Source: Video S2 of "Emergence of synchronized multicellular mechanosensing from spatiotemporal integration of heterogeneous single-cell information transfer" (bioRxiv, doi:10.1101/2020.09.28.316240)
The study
The authors grow confluent monolayers of human umbilical vascular endothelial cells (HUVEC) on the bottom of a microfluidic flow channel, apply controlled fluid shear stress, record calcium in single cells, and analyse statistically how cells' signals relate to one another.

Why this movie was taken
It shows a "cyclic" experiment, in which the flow stimulus is given in repeated rounds of about 2 min each (13 cycles analysed in the paper), at a shear stress of 0.2 Pa. Cells are loaded with the fluorescent calcium dye Calbryte-520 (grey, brighter when intracellular calcium rises). One panel, 10X dry objective. Images were acquired at 0.5 Hz; the printed clock runs from 0 to 1596 s, and distinct movie frames appear to be about 4 s apart. Scale bar 100 µm. The exact times at which flow goes on and off, and the flow direction in the image, are not stated.

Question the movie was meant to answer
How does the calcium signal of individual cells and of the whole monolayer behave during repeated rounds of shear stress?

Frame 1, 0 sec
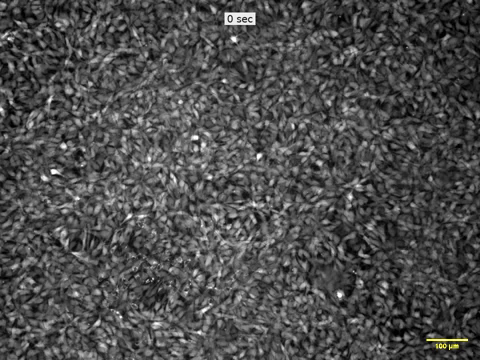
The endothelial monolayer appears to be at or near calcium rest: most cells give a similar, modest Calbryte-520 signal, and only a few scattered cells are much brighter, with no bright patch or wave linking them. Those few may be firing spontaneously, or may be stressed or heavily loaded cells; a single frame of a non-ratiometric dye cannot tell these apart. The HUVECs are tightly packed, and their short, spindle-to-polygonal bodies point in varied directions with only local swirls, so they show no sign of the alignment that endothelium develops over many hours of steady flow.

In other endothelial work, shear is sensed at the membrane and junctions through Piezo1, G-protein signalling and released ATP acting on purinergic receptors. Calcium enters from outside and IP3 releases it from the ER; pumps then return it to the ER or expel it, within tens of seconds to minutes. The rise helps activate eNOS and so relax vessels. Neighbours can share the signal through gap junctions and diffusing ATP.

Repeated rounds at 0.2 Pa will test whether cells respond alike each time, weaken as receptors desensitise or stores run down, or become better coordinated.

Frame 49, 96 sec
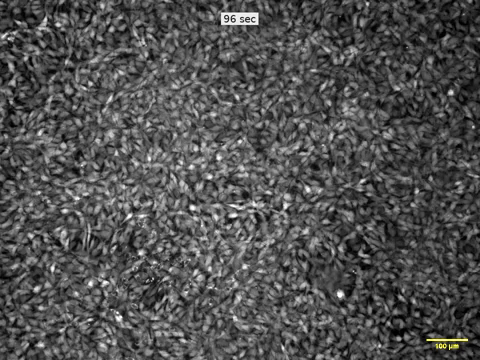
The HUVECs fire their own calcium transients out of step with one another, and the monolayer recruits more of them late in the interval. Most of the cells that were bright at the start fade to their neighbours' level within about 30–50 s, while others light up elsewhere and fade in turn. This answers the earlier doubt: most were firing. The cell beside the large dim patch stays bright throughout, so it is more likely stressed or heavily loaded.

From about 70 s new firings become more frequent: roughly 3% of cells stand at least 30% above their own baseline at 56 s, but nearly 6% at 96 s. Most cells stay out, so this is a raised chance of firing rather than a common response. A flow change could cause it, but one such rise could also be chance.

The rise and decay over tens of seconds fit brief IP3-driven release from the ER, followed by pumping back, though entry from outside could contribute. Most transients stay within one cell. Two slender adjacent cells brighten and dim together, which could reflect gap-junction sharing or chance, but no wave spreads from them.

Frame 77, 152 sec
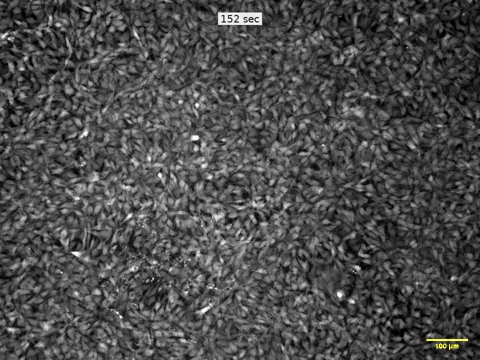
The endothelial monolayer lets its burst of recruitment subside: about 6% of cells are active at 100 s and under 4% by 152 s, as calcium clearance outpaces new firing. The sheet also looks dimmer by 152 s, but cells and the dark gaps between them lose the same fraction, about 8%, within 8 s. That is how a change in display scaling looks, so it is not evidence of a fall in resting calcium or of bleaching.

Against the falling number, individual cells still fire strongly at different times. A forked cell peaks at about 104–124 s and then fades, while an elongated cell fires by 144 s and others only by 152 s. These active cells are mostly far apart, and their neighbours stay dim, so little signal passes through gap junctions or ATP strongly enough to fire them. The persistently bright cell beside the dim patch does not change, which supports stress or heavy loading.

Thirteen rounds in 1596 s would average about 123 s each, so a new round may have begun in this interval. If so, it did not make the cells fire together; a modest change in how many fire remains possible.

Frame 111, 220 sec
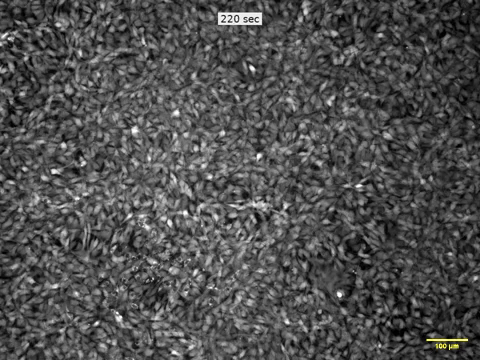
The monolayer recruits a second burst of single-cell transients, some of them in small local groups. Active cells rise from under 4% at about 156 s to nearly 6% at 184 s and fall back toward 4.6% by 220 s, some 90 s after the first burst. The firing remains scattered, so a flow round, if it is the cause, tips only a few cells over threshold.

In one group, a single HUVEC lights up by about 176 s, cells touching it are bright at 184 s, and by 200 s mainly one of them remains strong. Elsewhere a cell bright at 164 s is joined by its immediate neighbour at 176 s, and a few slender cells lying end to end brighten from about 200 s. I would soften the earlier claim that little signal passes between cells: these lags of 8–12 s suit slow, short-range coupling by IP3 or calcium through gap junctions, or by local ATP. Chance overlap or a shared local trigger is also possible.

Each group dies out within a few cells, so coupling, if present, is probably too weak to sustain a wave. Most active cells recover within tens of seconds, as expected from calcium pumping.

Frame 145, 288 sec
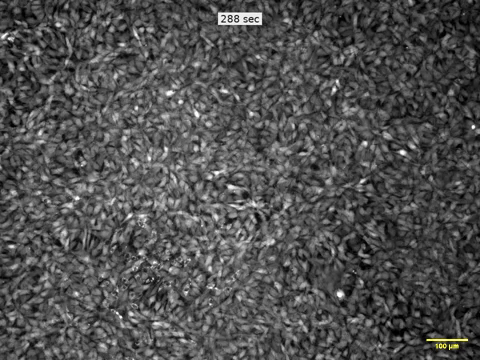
Activity passes from one set of HUVECs to another while the monolayer as a whole stays near rest. Most cells firing at 220 s have cleared their calcium by about 240 s, when few strong transients remain. A different set then fires: a rounded cell is bright at 256–264 s and recovered by 276 s, while others rise from 264 s onward. The earlier cells mostly stay quiet, consistent with a refractory period while ER stores refill and IP3 receptors recover.

Several new transients lie close together. Three nearby cells become bright in spatial order at about 264, 276 and 288 s, and elsewhere a cell active at 256 s fades before its neighbour is bright at 288 s. This adds modest support for short-range coupling, but such long lags, with cells between them staying dim, also fit independent firing.

The pickup after the 240 s lull could reflect a new flow round, but its staggered onset, without a sheet-wide rise, does not establish that.

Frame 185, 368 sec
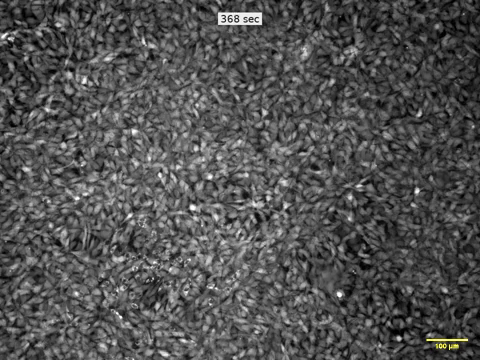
The endothelial monolayer reaches a third peak of recruitment and then quietens: about 6% of cells are active at 312 s, but 4% by 368 s. It still hands activity from one small set of HUVECs to another. The strongest cells at 288 s have mostly recovered by 304–312 s. Two well-separated cells are bright at 304–312 s, but one is near baseline by 328 s while the other is still declining. Others fire around 344–352 s and a further set by 368 s. This spread in duration probably reflects differences in IP3 supply, ER release and pumping speed between cells.

In the upper part of the sheet, two small neighbouring patches brighten by 344 s and stay raised, though weaker, at 368 s. Their roughly shared onset fits a local trigger such as released ATP, or coupling within each patch, but no front spreads outward.

A sheet-wide rhythm is now apparent: cells lose about 5% of their contrast against their surroundings over some 40 s after about 110 and 230 s, and start to do so again from 350 s. This 120 s spacing matches a flow round. It could reflect a small shared fall in cell calcium, or dye in the medium and slight defocus when flow changes. Recruitment peaked near 100, 184 and 312 s, before each loss, so flow may alter how many cells fire without making them fire together.

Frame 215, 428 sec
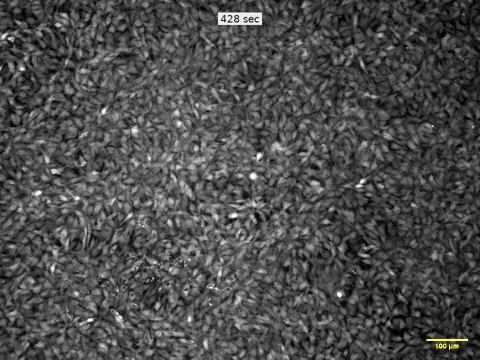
The monolayer recruits more single HUVECs again, from about 3.5% active near 392 s to 4.6% at 428 s, while the sets involved keep changing. The sheet looks darker by 428 s, but cells and gaps darken by similar fractions within about 12 s, as in a display change, so resting calcium need not have fallen. The two raised patches noted at 344–368 s have largely recovered by 428 s, so their local drive was temporary.

Transient length varies between cells. On the left side of the sheet, one cell is bright by 388 s, stays high through 416 s and is fading at 428 s, so IP3-driven release or calcium entry probably outlasts a single short release. An adjacent cell is brightest at about 400 s and weakens sooner. This 12 s lag again fits gap-junction or ATP coupling, without proving it.

Near the middle of the sheet, several nearby cells fire from about 416 s, with others bright by 428 s, but dim cells remain between them and no continuous wave forms. A new flow round could raise the chance of firing there; the staggered, partial recruitment still shows no synchronous response.

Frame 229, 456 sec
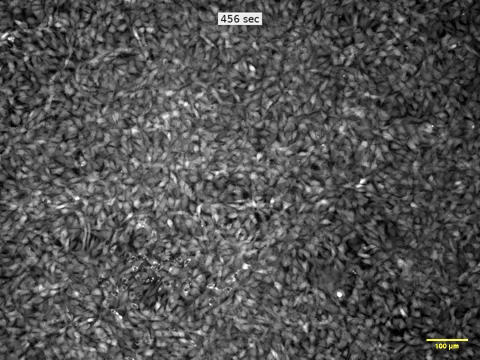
The monolayer replaces its strong single-cell transients with weaker, more clustered activity. Most HUVECs that were strong at 428 s, including those near the middle of the sheet, have cleared much of their calcium by about 448 s, so that partial recruitment was short-lived. In the left half, a slender cell is bright by 440 s and weakening by 456 s, consistent with a brief release followed by pumping.

From about 448 s, a group of nearby cells in the upper left-centre rises modestly together, and a smaller group to the right of centre is also raised. This graded sharing suits local ATP, gap-junction coupling or a common mechanical trigger better than one cell firing alone, but neither group sends out a front. Separate cells fire strongly by 456 s, one in the upper sheet and one below centre.

A few cells besides the one by the dim patch also stay bright throughout, so sustained calcium or heavy loading is not unique to it. A new flow round could underlie the clustered rise, but there is still no sheet-wide peak.

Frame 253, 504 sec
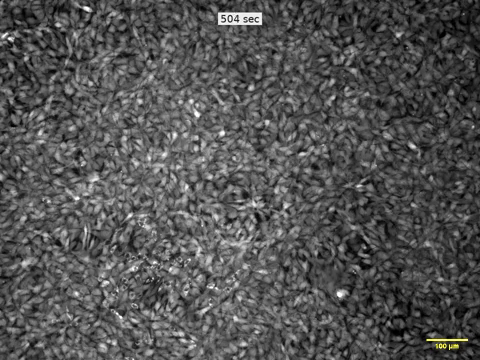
The monolayer lets its weak clustered activity subside and returns to scattered firing, so the shared drive at 448–456 s was brief. The upper left-centre group loses most of its extra calcium by about 472–480 s, without sending a wave outward. The two strong HUVECs at 456 s also recover, the upper one by about 480 s and the one below centre more slowly, consistent with pumping outpacing release at different rates.

Near the faded group, one cell is bright by 464 s and declines over tens of seconds, while a neighbour is strong at 472 s but much weaker by 480 s. Nearby cells peak around 488–496 s and another is bright at 496–504 s. This local sequence fits weak ATP or gap-junction coupling, but also independent firing.

Beside the dim patch, the persistently bright spot broadens from about 488 s. An adjoining cell may be responding to a stressed neighbour, perhaps through leaked ATP, or the cell itself may be changing shape. No sheet-wide rise marks a flow round.

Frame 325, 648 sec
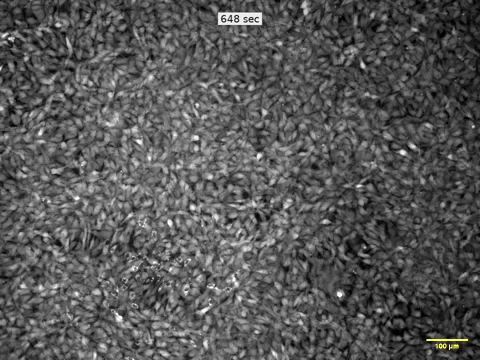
The endothelial monolayer passes through another swell of recruitment, still as single HUVECs out of step. Active cells rise from little over 3% soon after 504 s to about 5% at 592 s, then settle near 4.4% by 648 s. Given the average round of about 123 s, this span probably includes a flow onset, so flow may be recruiting a few more cells each round; a strong rise shared by all cells is not seen.

Transient length still varies. In the left half, a cell below the slender pair is bright at 528 s, still raised at 552 s and recovered by 576 s, whereas three separated cells further up are bright at 624 s and much weaker by 648 s. The first of these also fired at about 152 and 332 s, so it repeats every 180–190 s, longer than a flow round. Its own ER refilling and IP3-receptor recovery probably set that interval.

Near the other three, cells had been bright at 576 and 600 s. That succession could reflect local ATP or gap-junction coupling, but dim cells between them and lags of about 24 s fit independent firing equally well. The broadened spot beside the dim patch is compact again by 528 s, favouring a brief transient in an adjoining cell over lasting shape change.

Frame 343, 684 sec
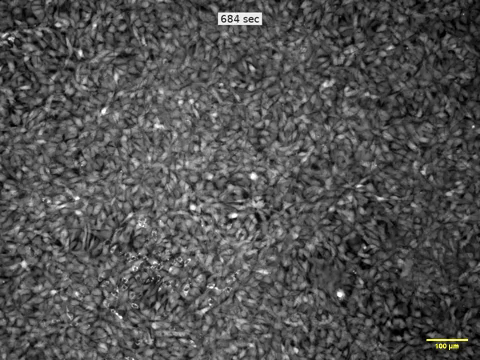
The monolayer again swaps one sparse set of active HUVECs for another, with no shared peak. Three separated mid-sheet cells that were bright at 648 s have largely cleared their calcium by about 664 s, consistent with pumps and ER reuptake outpacing release.

New transients start at staggered times. One mid-sheet cell, already raised at 648 s, stays strong through 684 s; a second is bright by 672 s and a third by 680 s. They lie roughly 100 µm or more apart, several cell widths, with dim cells between them. ATP spreading to a few sensitive cells could link them, but cell-to-cell relay through gap junctions should probably have raised the intervening cells. At least two of them also fired earlier, the first at about 88 and 376 s and the third at about 108, 256 and 432 s. Those earlier firings did not coincide, so independent firing on separate cycles is now more likely. Further up, two close small cells brighten together from about 672 s, a better candidate for local coupling.

The long and short transients now running side by side suggest that release and clearance still differ between cells, rather than following a common flow-timed cycle.

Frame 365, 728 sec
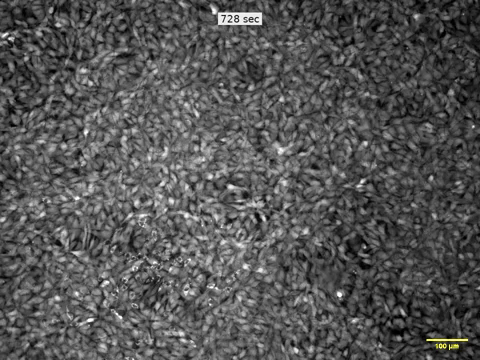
The monolayer trades one small mid-sheet set of active HUVECs for another, with the sheet as a whole still near rest. The three cells noted at 684 s lose most of their calcium by about 704 s, including the long-lasting one, so its release or entry was sustained but not permanent. The close pair further up also fades, which argues for a brief local trigger.

By 704 s at least three other mid-sheet cells are bright: one on the rim of a small dark gap, one beside a dark slit, and one further up that strengthens to about 720 s and stays raised at 728 s. The first two weaken by 728 s. Their similar onset could reflect a shared trigger, such as a flow change or local ATP, recruiting only sensitive cells. Cells bordering gaps may be more easily strained or stressed, but two cells are too few to show this. Dim cells between them and the absence of a front again argue against a gap-junction wave.

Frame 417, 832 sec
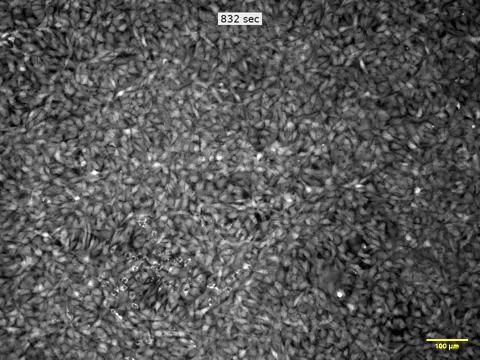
The endothelial monolayer goes through a lull and then one of its clearest bursts of recruitment. Active cells are down to about 3% near 780 s and rise to just over 5% at 828 s, with new firings most frequent at about 820–828 s. The mid-sheet cell still raised at 728 s has recovered by 744 s.

In the left half, several cells are bright at 744–760 s, including a touching pair, and are largely cleared by 780 s. Further left, two close cells are then bright at 780 s and a third beside them by 800 s; all three are near baseline by 816 s. Late recruitment of an immediate neighbour followed by joint recovery suits short-range gap-junction or ATP coupling, though a common local trigger would also fit. The signal stops at these few cells, probably because it falls below the threshold for IP3-driven release further out.

By 832 s separate cells across the middle of the sheet are active, two close ones having been bright at 816 s. Earlier bursts near 100, 184, 312, 448 and 592 s were spaced by roughly one to one and a half rounds, so a flow change acting on sensitive cells is a reasonable reading. Each burst still involves a small minority firing at staggered times.

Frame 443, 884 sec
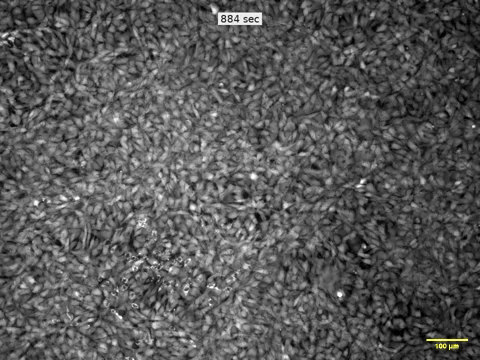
The endothelial monolayer falls back from its burst, with active cells dropping from about 5% at 832 s to under 3% by 884 s. Of the two close cells bright at 832 s, one holds until 848 s and is near baseline by 856 s, while the other declines more gradually, so clearance differs even between nearby cells.

A good relay candidate lies above them. One HUVEC is bright at 856 s; by 864 s it is fading as the cell touching it brightens, and the second stays raised at 876 s before weakening. A handover of about 8 s between touching cells fits IP3 or calcium passing through gap junctions, or local ATP, but it stops there. In their earlier firings these two cells kept no fixed order or delay, so coincidence of two separate cycles remains a serious alternative.

Elsewhere firing looks independent: a slender cell is bright only at 840–848 s, a cell in the upper right peaks around 848–864 s, and an isolated mid-sheet cell lights up by 876 s. That last cell also fired at about 108, 256, 432 and 684 s, so it refills and releases repeatedly at its own intervals of 150–250 s. Any flow change therefore shifts how many cells fire more than when each one fires.

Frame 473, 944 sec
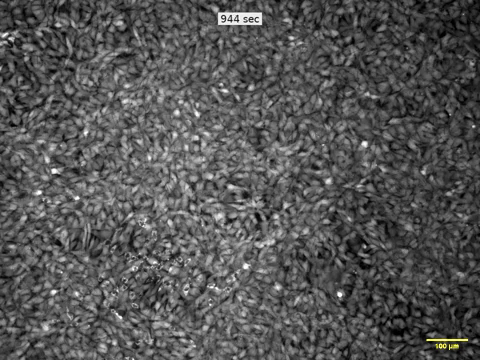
The endothelial monolayer completes another turnover of single-cell transients, then shows a modest clustered rise, but still no sheet-wide peak. The isolated mid-sheet cell that appeared at 876 s is near baseline by 904 s, a brief release that was rapidly cleared. Below and left of it, one tapering cell stays high from 896 to 924 s and recovers by 936 s, whereas a nearby HUVEC is bright only at 912–924 s. The two start about 16 s apart yet decline together, with dim cells between them, so any coupling is doubtful.

From about 924 s, several small cells in the upper left-centre brighten moderately, and two close ones strengthen through 944 s. Local ATP, gap-junction sharing or a flow change acting on sensitive cells could produce this patchy recruitment. In the right half, one cell bright at 912–924 s fades as another, roughly 50 µm away, stays high to 944 s; cells between remain dim, favouring diffusing ATP or coincidence over direct relay.

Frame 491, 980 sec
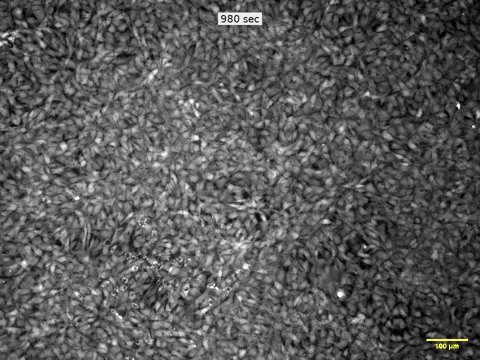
The endothelial monolayer shifts from scattered single-cell transients toward local groups, still without a sheet-wide calcium peak. In the upper left-centre, one of the two close HUVECs bright at 944 s has largely recovered by 956–960 s while the other persists, and small cells touching it brighten through about 968–976 s. This recruitment fits IP3 or calcium passing through gap junctions, or local ATP, though it stops within a few cells.

Beside the dark slit, a cell fires by 956 s and is almost cleared by 980 s. A cell at that border also fired at 704 s; if it is the same cell, its stores recovered enough to release again, roughly two average rounds later. That hints at repeatable sensitivity, but one pair of events cannot show flow-locking.

Two further groups rise from about 968–976 s: adjoining slender cells in the upper left and a diffuse patch below centre. Their similar timing could reflect a flow change, but most cells between them stay near rest.

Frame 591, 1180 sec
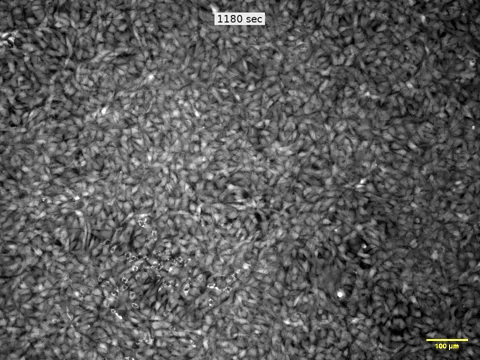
The endothelial monolayer lets the local groups of 980 s die away and becomes clearly less active. New firings fall to about 48 per minute across the sheet, from 70–90 per minute before 980 s, and only about 2.4% of cells are active by 1180 s. A small swell to about 3% near 1064 s is weaker than the earlier bursts. Falling excitability could come from incomplete ER refilling, receptor desensitisation over repeated rounds, or light and dye stress.

The slender upper-left cells and the patch below centre are near rest by 1016 s, while one cell in the upper left-centre group recovers more slowly. Two mid-sheet HUVECs are bright at 1080 s and largely cleared by 1112 s, when a cell beside the upper one is bright; it recovers by 1144 s. That succession would suit gap-junction or ATP coupling, but each could also be on its own cycle.

Below the slender pair, the cell active at 528 s fires again at about 1108 s. It has now fired roughly every 180–210 s since 152 s, so it still refills its ER stores, though its last peak is lower than in its first few firings. An upper left-centre cell near the 980 s group is also raised again by 1144–1180 s.

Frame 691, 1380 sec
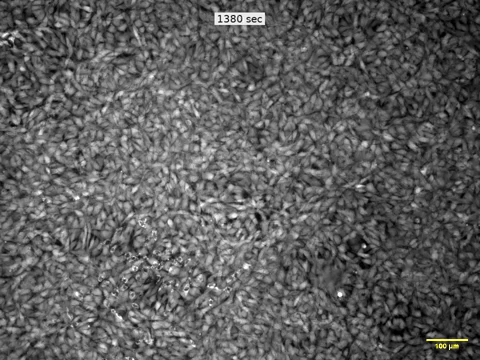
The endothelial monolayer continues to quieten: new firings fall to about 39 per minute, and active cells from about 2.4% at 1180 s to 1.4% at 1380 s. Cells that repeat also reach lower peaks than they did early on. The two upper-left HUVECs bright at 1180 s recover by 1216 s, when a different scattered set is active; most of these have cleared by 1248 s.

Firing then resumes cell by cell. Cells on the rim of the small dark gap are bright at 1280 s and recovered by 1312 s. One mid-sheet cell is high at both 1312 and 1344 s, so its release or entry is probably prolonged, but it is near rest by 1380 s. A diffuse patch below centre appears at 1312 s, perhaps where one rose at 980 s, and two close upper-left cells are bright at 1344 s; local ATP or gap-junction coupling could explain both.

Continued firing in some cells argues against complete store depletion, but fewer and weaker transients fit partial depletion, desensitisation of receptors or mechanosensors, or photodamage. The approximately two-minute swell of recruitment seen earlier is no longer distinct, although cell contrast against the surroundings still falls after about 1190 and 1310 s, keeping the 120 s rhythm.

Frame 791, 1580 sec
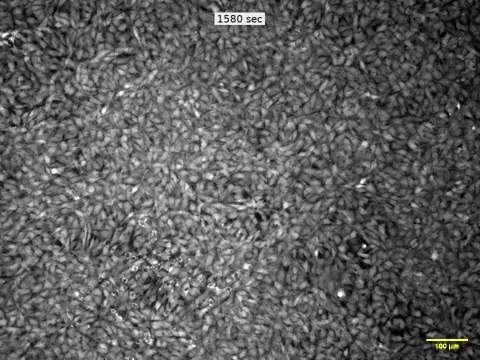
The endothelial monolayer is now far quieter than at the start: single HUVECs and small groups still fire out of step, but only about 20 firings begin per minute, against nearly 90 in the first five minutes. About 1% of cells are active for most of the interval and almost none near 1552 s. In the left half, a few nearby cells rise by 1416–1448 s and fade by 1512 s, while a separate cell is high at both 1480 and 1512 s and recovered by 1544 s, showing that release or entry still outlasts a short burst in some cells.

By 1580 s slender upper-left cells lying end to end are bright. The lowest of them was bright throughout, but two cells above it rise together from about 1560 s and the next one up only at about 1580 s. This order suits spread along the row through gap junctions or ATP, though a common trigger is possible. Right of the dim patch, different cells fire at 1480, 1544 and 1580 s, too far apart to suggest direct relay.

Some excitability therefore survives about 13 average rounds, but most of it is gone. The rest of the sheet is not visibly dimmer, so dye bleaching alone does not explain the loss; desensitisation, depleted stores or phototoxicity could.

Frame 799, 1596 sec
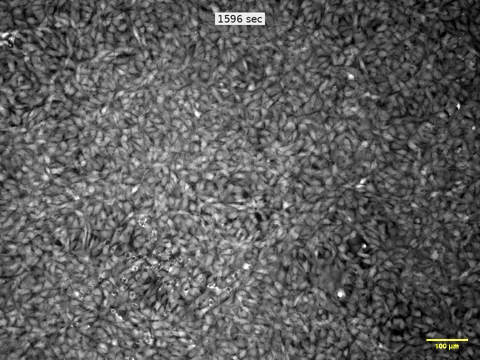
The endothelial monolayer ends with a small set of cells clearing their calcium while another cell starts. Of the slender upper-left HUVECs lying end to end, the upper of the pair that rose at 1560–1572 s loses much of its signal by 1588–1596 s, while its partner declines more slowly; the next cell up is still raised at 1588 s and weaker by 1596 s. Pumps and ER reuptake therefore probably outpace release at a different rate in each cell. This staggered recovery neither proves nor excludes gap-junction coupling along the row.

A separate cell at the left also recovers gradually, whereas a slender cell nearer the middle stays high throughout. In the upper right, an isolated cell has lit up by 1596 s while its neighbours remain dim. It has fired about ten times since 56 s, at intervals of some 130–220 s, so in this cell release and refilling still work at the end.

Across the movie, rounds at 0.2 Pa produced no obvious sheet-wide calcium peak. Recruitment swelled about every two minutes in the first 1000 s, which fits a flow effect on a minority of cells, and firing then fell to roughly a quarter. Without flow times or an unstimulated sheet, neither change can be assigned to shear.

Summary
The HUVEC monolayer behaves as a sheet of separately excitable cells, many of them slow oscillators. In other endothelial cells, shear releases ATP, which opens P2X4 channels and lets calcium in [PMC6297820]; IP3 can add ER release, and pumps restore rest. Here single cells fire for about 30–60 s, out of step, and recover. About 40% of tracked cell positions fire at least once and 17% at least four times. The same cell typically fires again after about 200 s (middle half 150–255 s), longer than a 120 s round, so refilling and receptor recovery probably set each cell's pace. Recruitment swells modestly, from about 3–4% of cells active to 5–6%, near 100, 184, 312, 448, 592 and 828 s. After about 980 s firing fades: new transients fall from nearly 90 per minute early on to about 20 per minute by the end, and their peaks weaken. Small groups form, and a handover between touching cells at 852–876 s is a candidate for gap-junction or ATP coupling, but no wave travels far.

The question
Individual HUVECs give repeated transients in shifting, asynchronous sets, while the monolayer shows no obvious common calcium peak. Frames appear rescaled one by one, so absolute sheet brightness cannot be read, and a small rise shared by all cells could be hidden. Two measures that survive rescaling do carry a two-minute rhythm. Cell contrast against the surroundings falls by about 3–5% after 110 s and every 120 s thereafter, as expected of flow rounds, though dye in the medium or focus could contribute. In the first 1000 s firing starts also cluster at about 125 s, more often than chance, with roughly half as many again at the favoured phase as at the poorest; later this is not detectable. Flow probably nudges a minority of cells nearer threshold rather than synchronising the sheet. The late decline could be adaptation, store depletion or phototoxicity. Flow times and a no-flow sheet are needed to separate them.

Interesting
1. Some cells keep their own clock: the cell below the slender pair fires at about 152, 332, 524, 704, 900, 1108, 1296 and 1480 s, and one in the upper right fires about ten times between 56 and 1596 s. Their intervals differ from the 120 s round. I am confident of the repetition, not of its cause. Change the round length and see whether these cells follow.

2. Firing falls to about a quarter, while the displayed sheet does not dim. I am confident of the fall, including after allowing for rising background, but not of the cause. Compare an unstimulated sheet under the same light, then test store content with thapsigargin.

3. Neighbour coupling is weak. Firing starts within 12 s of each other are about 1.5 times commoner than chance between positions 12–26 µm apart, and not clearly commoner beyond; some pairs may lie on one cell. My confidence is low to moderate. Block gap junctions (carbenoxolone) or degrade ATP (apyrase).

4. In the lower left, bright puncta and faint ring-like rims become clearer with time and persist to 1596 s. Dye trapped in organelles, stressed cells or debris could explain them. Test with organelle and viability dyes.

